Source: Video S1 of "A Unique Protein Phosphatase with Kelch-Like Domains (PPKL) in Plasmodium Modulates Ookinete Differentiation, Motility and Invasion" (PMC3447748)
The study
The authors delete the ppkl gene in P. berghei and compare the mutant with wild-type parasites through the life cycle, including the ookinete, the elongated stage that forms from the fertilised female gamete in the mosquito gut.

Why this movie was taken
It is the wild-type control of the motility assay; a companion movie shows the ppkl mutant. Ookinetes were grown from infected mouse blood for 24 h in ookinete medium, embedded in dilute Matrigel and filmed by time-lapse video microscopy. There is one greyscale panel with no fluorescent marker; the other cells in view are from the same culture of infected mouse blood. The paper measures speed over a 10 min period, but the frame interval and exact length of this file are not stated, and no clock or scale bar is visible in the first and last frames.

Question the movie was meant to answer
Does a wild-type ookinete change position or shape in the gel over time, and if so, along what path and how fast?

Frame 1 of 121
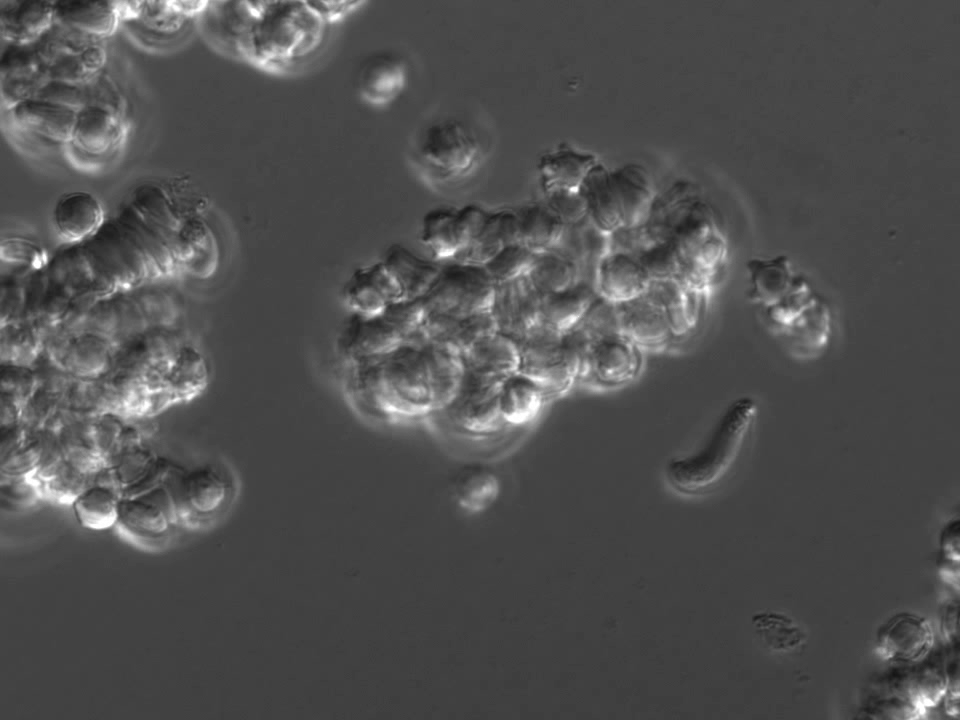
The ookinete is the single slender, curved cell lying free in the gel beside a large clump of blood cells. It has reached the elongated, polarised form expected of a mature wild-type parasite after 24 h, with one end broader than the other and fine granules inside, some of them probably haemozoin left from haemoglobin digestion.

From other work, ookinetes move by gliding, without cilia or crawling protrusions. Micronemes at the apical end secrete adhesins such as CTRP, and an actin-myosin motor, held between the plasma membrane and the inner membrane complex, drives them rearward so that the cell advances. Subpellicular microtubules and the inner membrane complex maintain the curved shape, which with the chiral cytoskeleton tends to give spiral paths in gel. In the mosquito, this motility carries the parasite across the midgut wall.

Matrigel gives the parasite a matrix to grip, so the assay tests whether the motor, adhesion and polarity work together; this cell sets the normal standard for the ppkl mutant. The neighbouring red cells, some stacked like coins and some spiky, have no motility of their own and serve as landmarks. One frame cannot show whether the ookinete is gliding or which end leads.

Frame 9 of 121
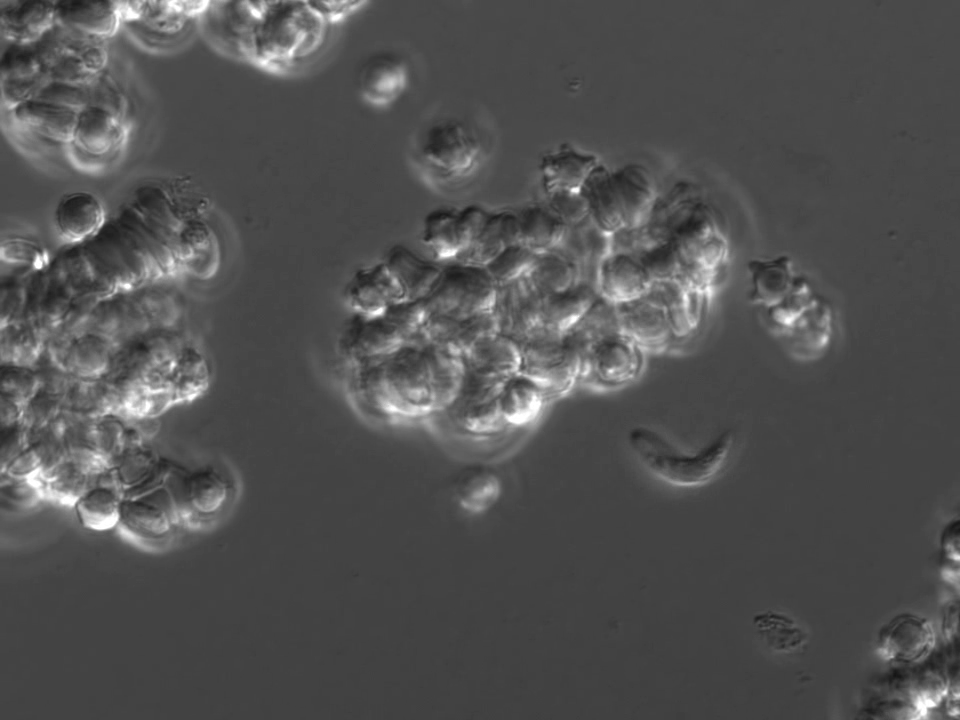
The ookinete is gliding, with its broader end in front, so that end is probably the apical pole where micronemes release adhesins. This end has advanced nearly half a body length and swung toward the blood-cell clump, while the narrower end follows through the space the body has left. The neighbouring red cells hold their places, so drift or flow of the gel cannot account for the movement.

The parasite advances progressively rather than in one jump, as expected if actin-myosin motors keep pulling adhesins rearward against the Matrigel. Its outline opens from a hooked curve into an even crescent, concave toward the clump. This need not mean that the cell bends: a stiff, permanently curved pellicle gives the same change when the cell rolls about its long axis and shows its curve from another side, and some flexing may add to it.

The leading part now looks paler and the granule pattern has changed, which favours tilting or rolling. That would fit a helical path, but this short arc cannot yet distinguish a helix from a simple turn.

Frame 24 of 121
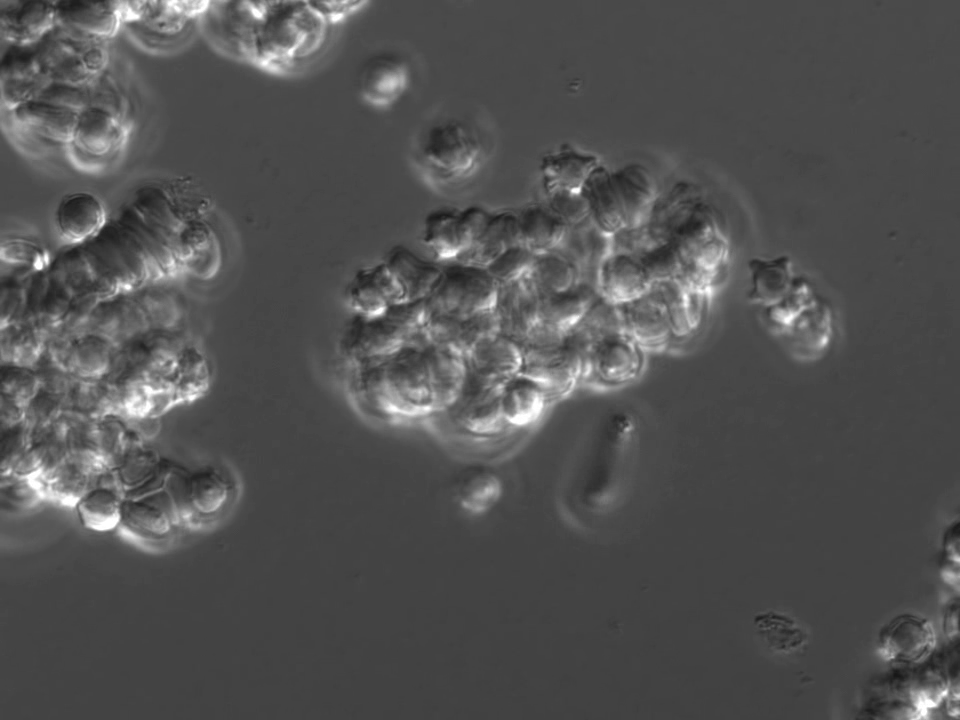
The ookinete keeps gliding and makes a sharp three-dimensional turn just beside the blood-cell clump. The crescent first flattens to a straight bar as the cell rolls. The front half then tips steeply out of the focal plane, so the body is seen nearly end-on as a round, granular knob, still sharp, while the tip beyond it is lost from focus. That tip reappears as a blur heading away from the clump. The trailing end, with its dark granules, slides up to the knob and passes around the bend. By now the cell has changed heading by a right angle or more and lies mostly at another depth, with only its rear tip still fairly sharp.

The bend stays nearly fixed against the stationary red cells while the body threads through it, so the parasite is travelling along its own track, not simply pivoting or flexing. This is what one expects if adhesins hold the gel while the motor carries the body past them, and it supports the same end leading throughout.

The roll followed by an out-of-plane turn strengthens the case for a helical path, though the nearby clump may have deflected the cell.

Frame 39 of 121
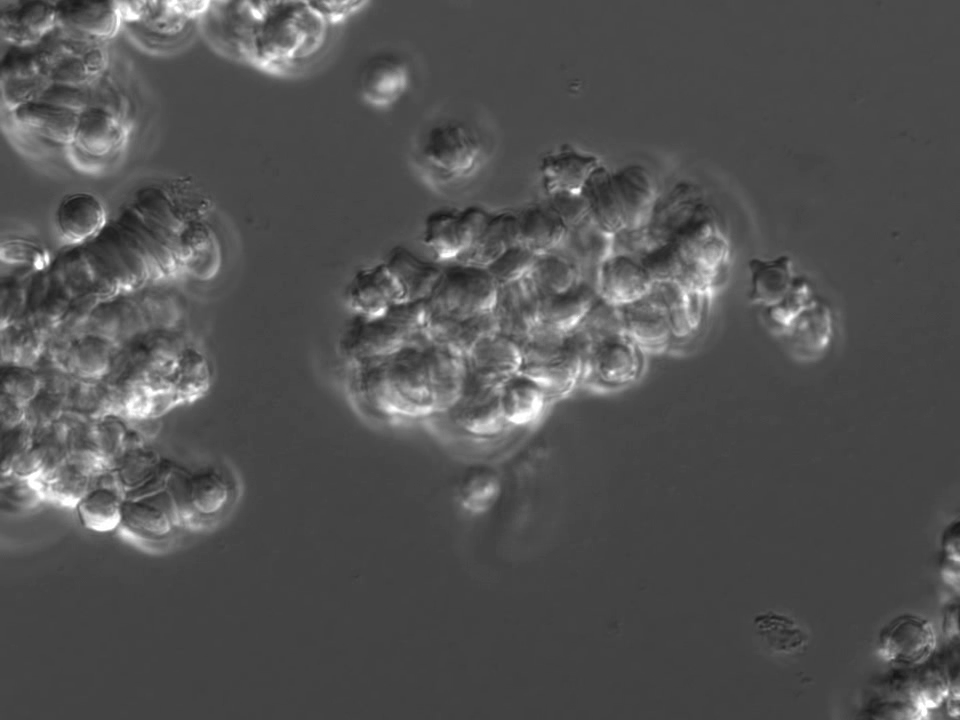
The ookinete completes a second turn of the same kind as the first, which makes a helical path more likely than a single deflection. From its retreat beside the clump, its leading end curves back in open gel and comes closer to focus, and the body forms a crescent concave toward the clump as the rear follows round the bend. The broad front then enters the gap between the clump and a lone red cell, doubles back, and re-emerges as a faint limb running away from the clump past that red cell. The granular rear tip shortens toward the bend and follows it round, so that by the end only a blurred outline and this small patch remain.

The crescent repeats the earlier one about 20 frames later, displaced sideways by roughly a body length, as expected if a curved cell rolls once while it advances by one length. The bend in open gel cannot be explained by collision alone, although the clump and the lone red cell may have helped to turn the front. The fading reflects movement in depth, not lysis. The red cells stay put, apart from a very slight, passing shift of those nearest the parasite.

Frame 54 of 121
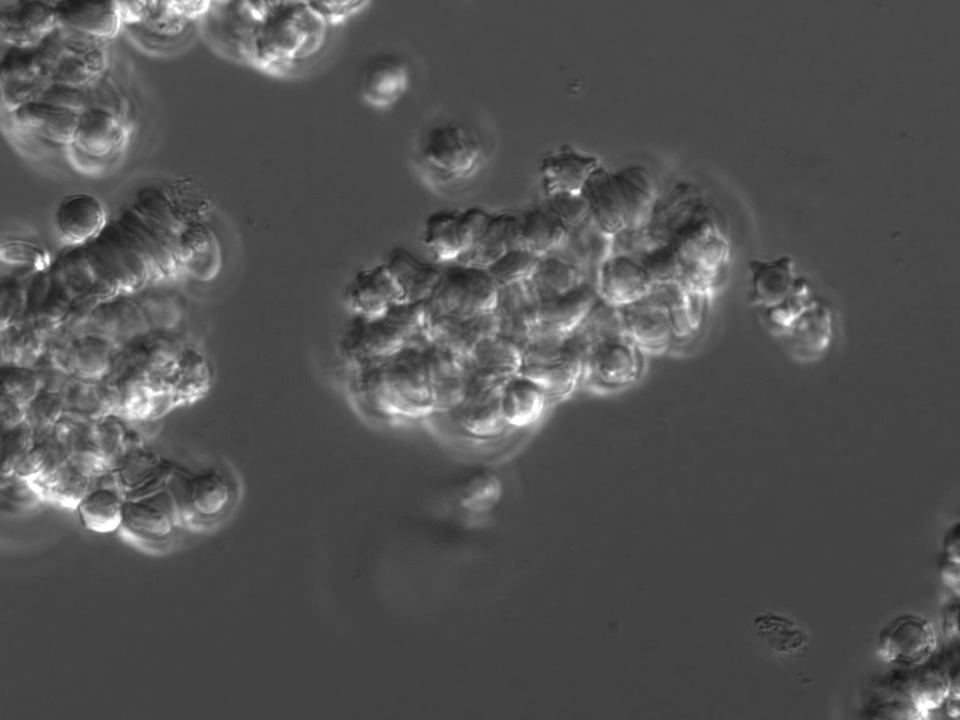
The ookinete is still gliding while out of focus, and it now curves around the lone red cell. Its blurred body first lies alongside that cell, pointing away from the clump. The granular patch near the clump disappears as the rear follows the front out of the bend, and the shadow then sweeps around the red cell's far side until it lies roughly at right angles to its earlier heading. The swing back after each retreat from the clump is the same as in the previous turn, one stage further along the path.

By the end only a faint, broad shadow remains, so the parasite has probably moved still farther from the focal plane, though whether up or down cannot be told. Another bend linked to a change in depth fits a curved cell following a helical path, with the motor and adhesins working continuously. Steering around the red cell is an alternative, but that cell moves by only a few hundredths of the parasite's length and may lie at another depth. Speed measured in the image plane would miss the movement in depth.

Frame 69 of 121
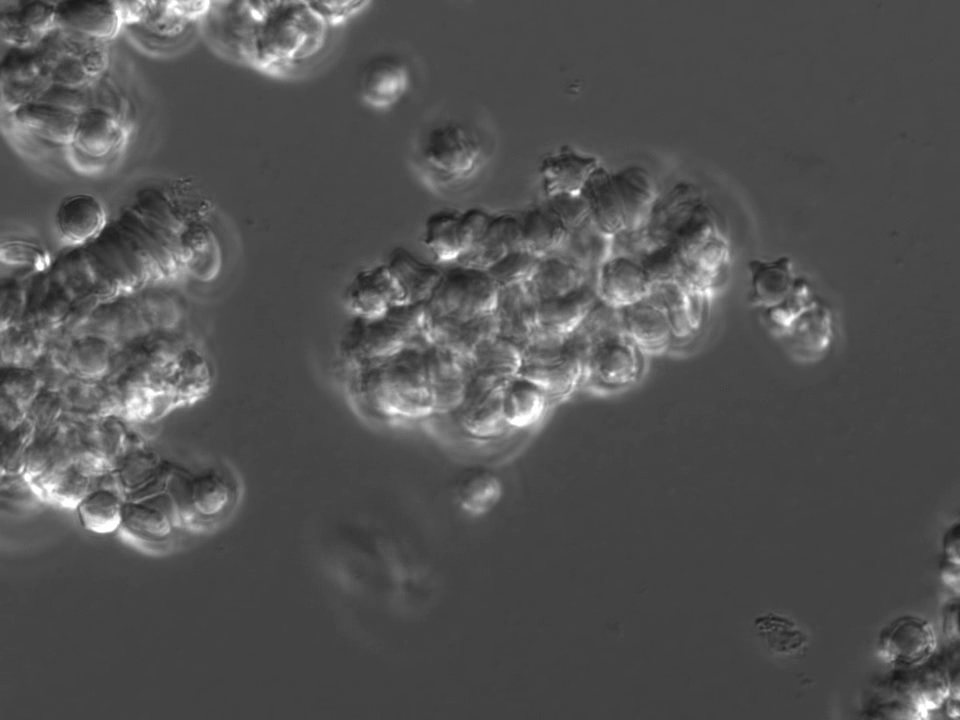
The ookinete is still gliding out of focus. It has left the lone red cell and turned again in the open gel beyond it. The parasite's shadow first withdraws from that cell, which stays in place, then re-forms as a faint elongated blur. The blur's long axis swings from roughly parallel to the clump's edge, through pointing away from it, to oblique. Since this bend continues with no visible cell in the way, steering around the red cell explains it less well than the parasite's own curvature combined with rolling, as on a helical path.

Later the blur changes position little but becomes slightly more distinct, so the parasite may be tilting or starting back toward the focal plane. The small in-plane shift need not mean that the motor has slowed, because travel in depth is hidden. Adhesion and actin-myosin force probably continue, but neither the leading end nor true speed can be read here.

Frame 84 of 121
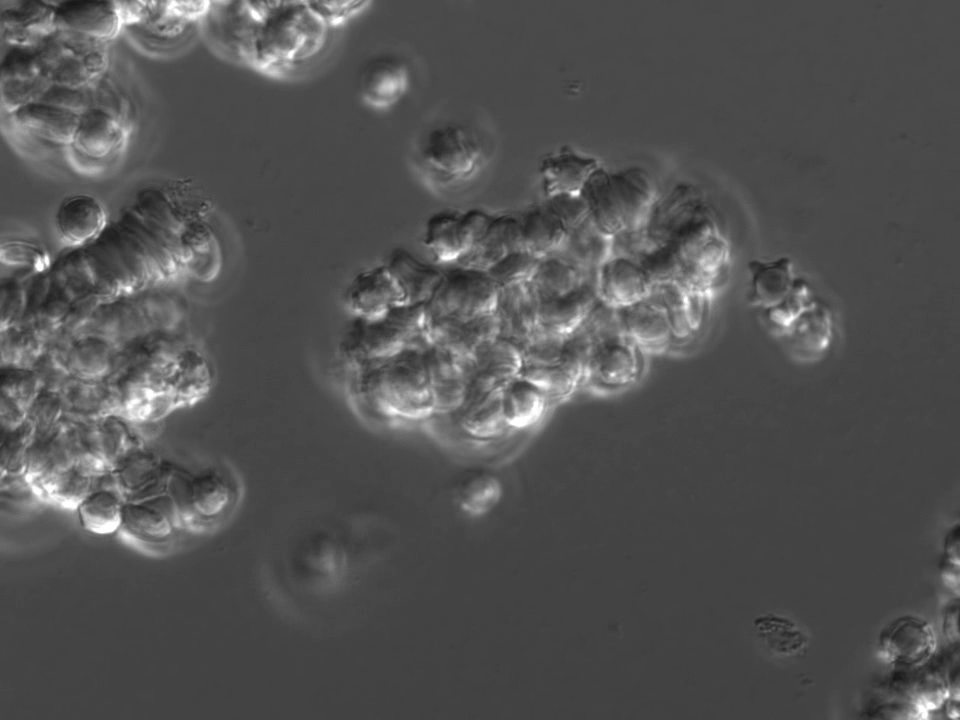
The ookinete is still gliding at another depth, and it makes a further turn in open gel, now heading farther from the lone red cell. Its blurred body first keeps its oblique pose, then becomes an arch. The limb on the lone red cell's side fades, and the body re-forms with its long axis swung through roughly a right angle. This order suggests that the rear is following the front around a bend, as in the earlier in-focus turn, with the end farther from the red cell probably leading.

By the end that end is a compact, brighter spot with a faint tail, so the parasite is probably tilted steeply, its body partly end-on. The cell shifts only about half a body length in the plane, but turning and tilting continue, which argues against a stalled motor. Repeated bends with no visible obstacle strengthen the helical reading: a curved, chiral cell rolling as actin-myosin drives it forward. The blood cells stay put, so flow is not carrying it.

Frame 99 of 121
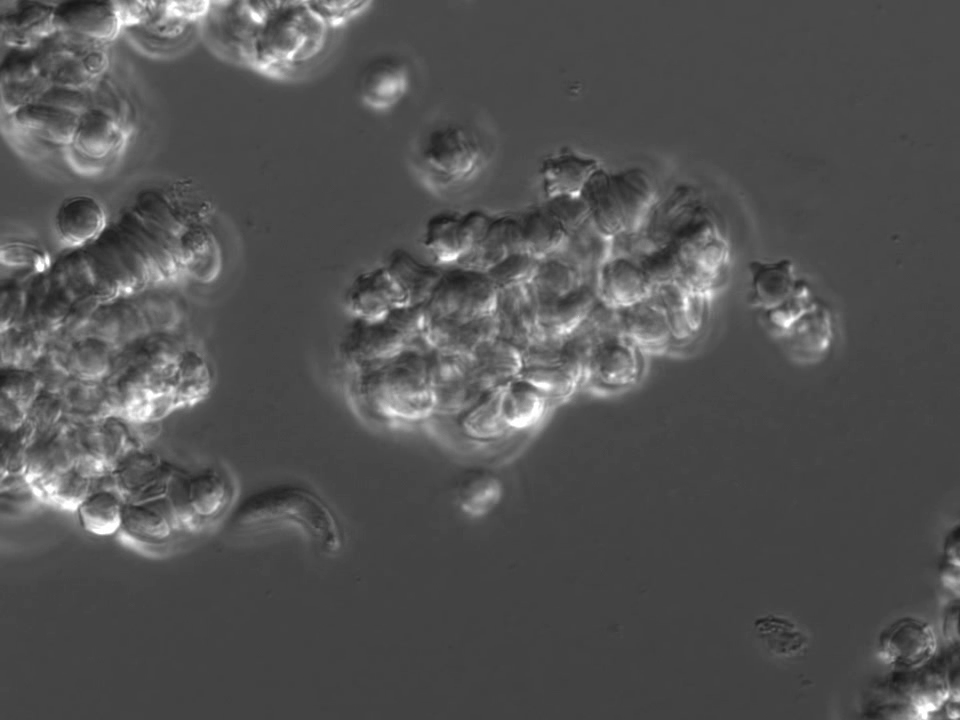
The ookinete is gliding back up or down into the focal plane and heading toward the clump on the far side from the lone red cell. Its body first appears as a short, granular segment where the steeply tilted end had been. It then extends into a full crescent, with its front advancing roughly half a body length in the plane. This lengthening is the tilted cell levelling out, not growth: the visible rear portion hardly shifts sideways while the body emerges past it. This supports the earlier guess that the end farther from the lone red cell was leading.

The narrower tip with dark granules comes into focus last, matching the rear seen earlier, so the parasite has probably kept the same end in front throughout. Return from depth along another bend fits a helical track, produced by a curved cell rolling as actin-myosin pulls on its adhesins, and shows that the motor had not stalled.

The front is already blurring beside the second clump, perhaps changing depth again. As it closes in, the outermost red cell there shifts by about a tenth of its width away from the parasite, while cells deeper in the clump move less. The advancing front is therefore probably pushing it, directly or through the gel between them.

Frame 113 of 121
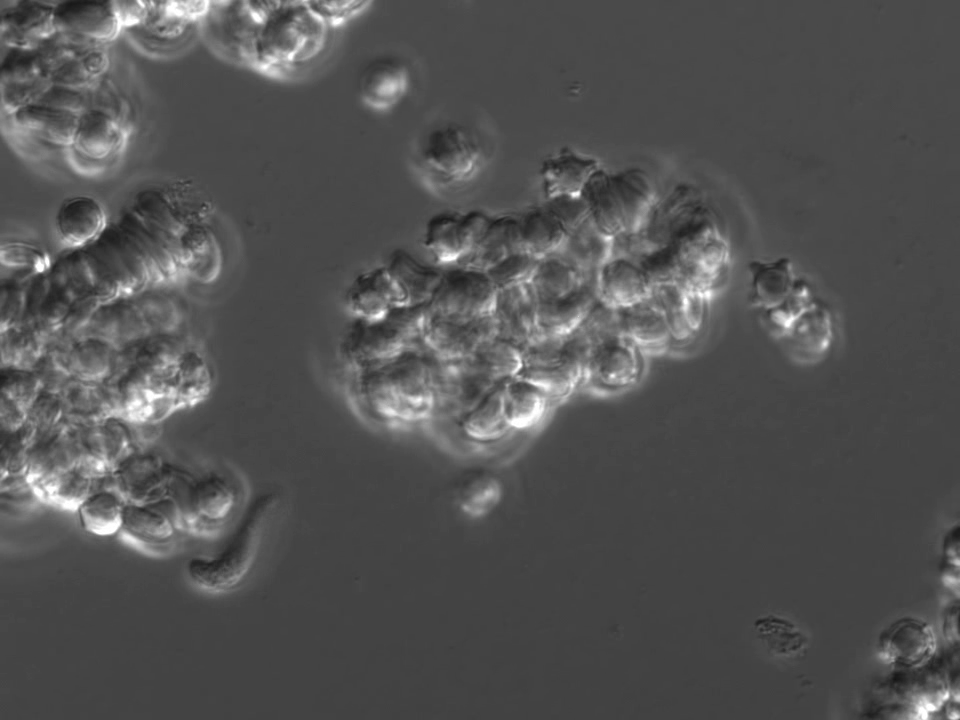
The ookinete is gliding around the edge of the second clump, broad end first. Its blurred front turns away from the clump, sharpens as it passes the outermost cells, then curls back along the clump's outer edge. The granular rear moves up to where the arch of the body had been, then blurs. Both ends advance by roughly half a body length or more, so the cell is travelling along its own track and keeping the same polarity.

The body passes from a crescent through a shallow S to the opposite bend, now concave toward the clump. A flat circular path would keep the same turning direction. This reversal, with the two ends exchanging focus, suggests that the curved cell is rolling about its long axis as actin-myosin pulls on gel-bound adhesins, strengthening the helical reading. Pellicle flexing and steering by the clump may contribute.

The nearest red cell, pushed slightly away as the front arrived, now swings back by nearly a fifth of its width toward the passing parasite; cells farther in follow by smaller amounts and distant ones not at all. Gel tethered to the parasite may be pulling the cells with it. In another apicomplexan, Toxoplasma, gliding parasites pull the surrounding matrix inward (PMC9839348). Direct contact remains uncertain.

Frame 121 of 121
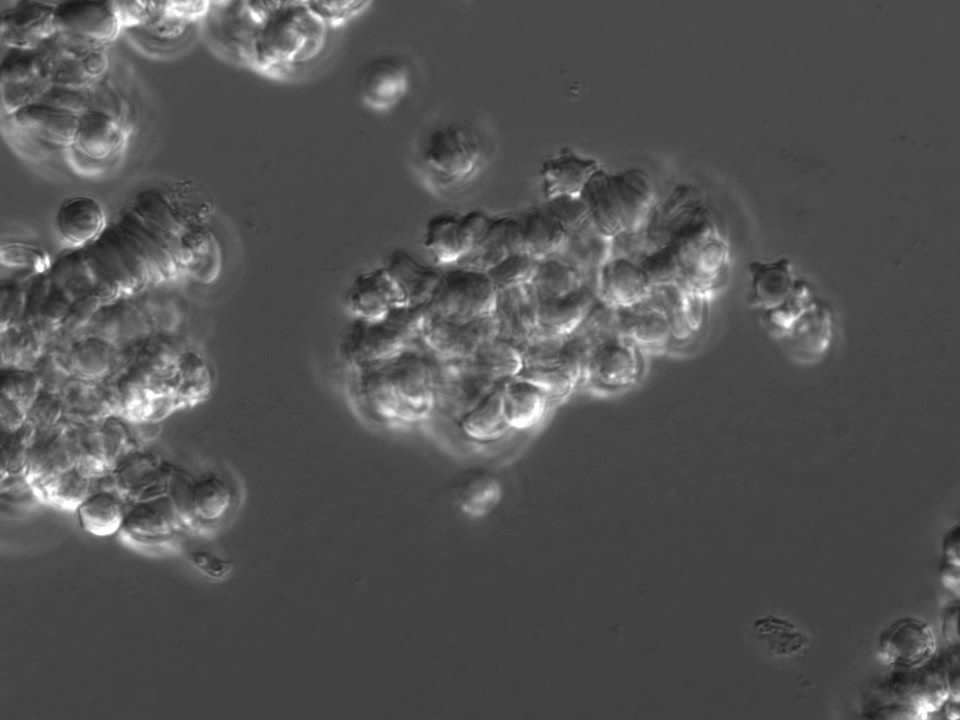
The ookinete is gliding into or past the edge of the second clump, above or below its cells, and nearly its whole body passes out of view. Its front fades first beside the outermost red cells. The blurred rear then swings round, sharpens and follows the same bend, covering most of a body length in the plane. By the end only a small tip with dark granules remains, matching the rear seen earlier, so the cell has probably kept one polarity throughout. This ordered disappearance indicates travel in depth, not shrinkage or lysis.

The outermost red cell, drawn toward the parasite just before, springs most of the way back as the body passes, and cells along the edge shift very slightly away from the entering front, while more distant ones stay still. The gel and clump therefore behave elastically under the parasite's push and pull. One edge cell also changes its look, but the out-of-focus body now probably overlies it, so real reorientation cannot be told from overlap.

Overall, this wild-type cell shows sustained, repeatedly turning gliding, most consistent with a helical path driven by actin-myosin and gel-bound adhesins. Without a time or length scale, its speed cannot be calculated here.

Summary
A wild-type ookinete glides through Matrigel by coupling a polarised, curved body to the gel. In other work, apical micronemes release adhesins, and actin-myosin beneath the plasma membrane drives them rearward. Here, the broader end leads and the narrow, granular end follows whenever polarity can be read. No clock is visible, so times are frame numbers.

The parasite advances toward the large clump (frames 1–9), rolls and turns sharply beside it while tipping out of focus (by 24), and repeats the same turn one body length farther on (24–39). It travels at another depth past the lone red cell and turns again in open gel (39–84). It returns to focus as a crescent (by 99), reverses its bend at the second clump (99–113), and passes almost entirely out of view there, leaving a granular tip (121). The front turns away from the clumps about five times, near frames 16, 37, 57, 79 and 103, or roughly once every 20–24 frames. Such regular turns and depth changes fit a curved cell rolling along a helix, with the motor working throughout most or all of the movie.

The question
Yes: the ookinete changes position and apparent shape. Between frames 1 and 121 it moves roughly four to five body lengths in the plane, about one length per turn, while most blood cells hold their places, excluding bulk drift. Its true track is longer. Frames 1–39 and 97–121 show the path best. In the companion mutant movie the parasite, still retort-shaped, does not move relative to its neighbours.

The movie answers motility clearly but path and speed only partly. A helix is probable, not proven, because the cell is out of focus for much of frames 39–84. Changes in outline come largely from rolling and tilt, and how much the body truly bends cannot be told. Speed cannot be calculated without time and length scales. If the file spans the 10 min over which the paper measures speed, one turn would take about 1.8 min, close to the 1.6 ± 0.4 min per helical loop measured for wild-type P. berghei ookinetes in Matrigel (PMC4286792). One wild-type cell cannot show what PPKL does.

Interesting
1. Similar poses recur after about 20–24 frames (frames 5 and 27, and again near 114), and the bend reverses between frames 99 and 113, suggesting body rolling in step with advance. In other work ookinetes follow left-handed helices (PMC4286792); handedness cannot be read here because the sign of the depth change is unknown. Confidence in rolling is moderate to good, since steering could contribute. Three-dimensional tracking away from blood cells would measure handedness and pitch.

2. Two or three dark granule clusters stay near the trailing tip, clearest in frames 12–18, 24, 99–108 and 121, though finer grains also fill the front half (frames 89–93, 110–116). They may be haemozoin vesicles associated with crystalloids, as known in rodent malaria ookinetes (PMC4459735). I am fairly sure of the position, unsure of the identity. Polarised light would identify haemozoin, and a tagged LAP protein would mark crystalloids.

3. Red cells at the second clump move away by about a tenth of a cell width as the front arrives (93–99), swing toward the parasite (103–113), then largely spring back. The shift shrinks with distance, so force transmitted through the gel is likely, resembling the inward matrix pull of gliding Toxoplasma (PMC9839348). Confidence is moderate, because optical overlap matters. Cells in the large clump also rearrange abruptly near frames 98–101, when the parasite is far away, so not every cell movement is its doing. Beads in the gel, with an actin inhibitor such as cytochalasin D as control, could measure force.

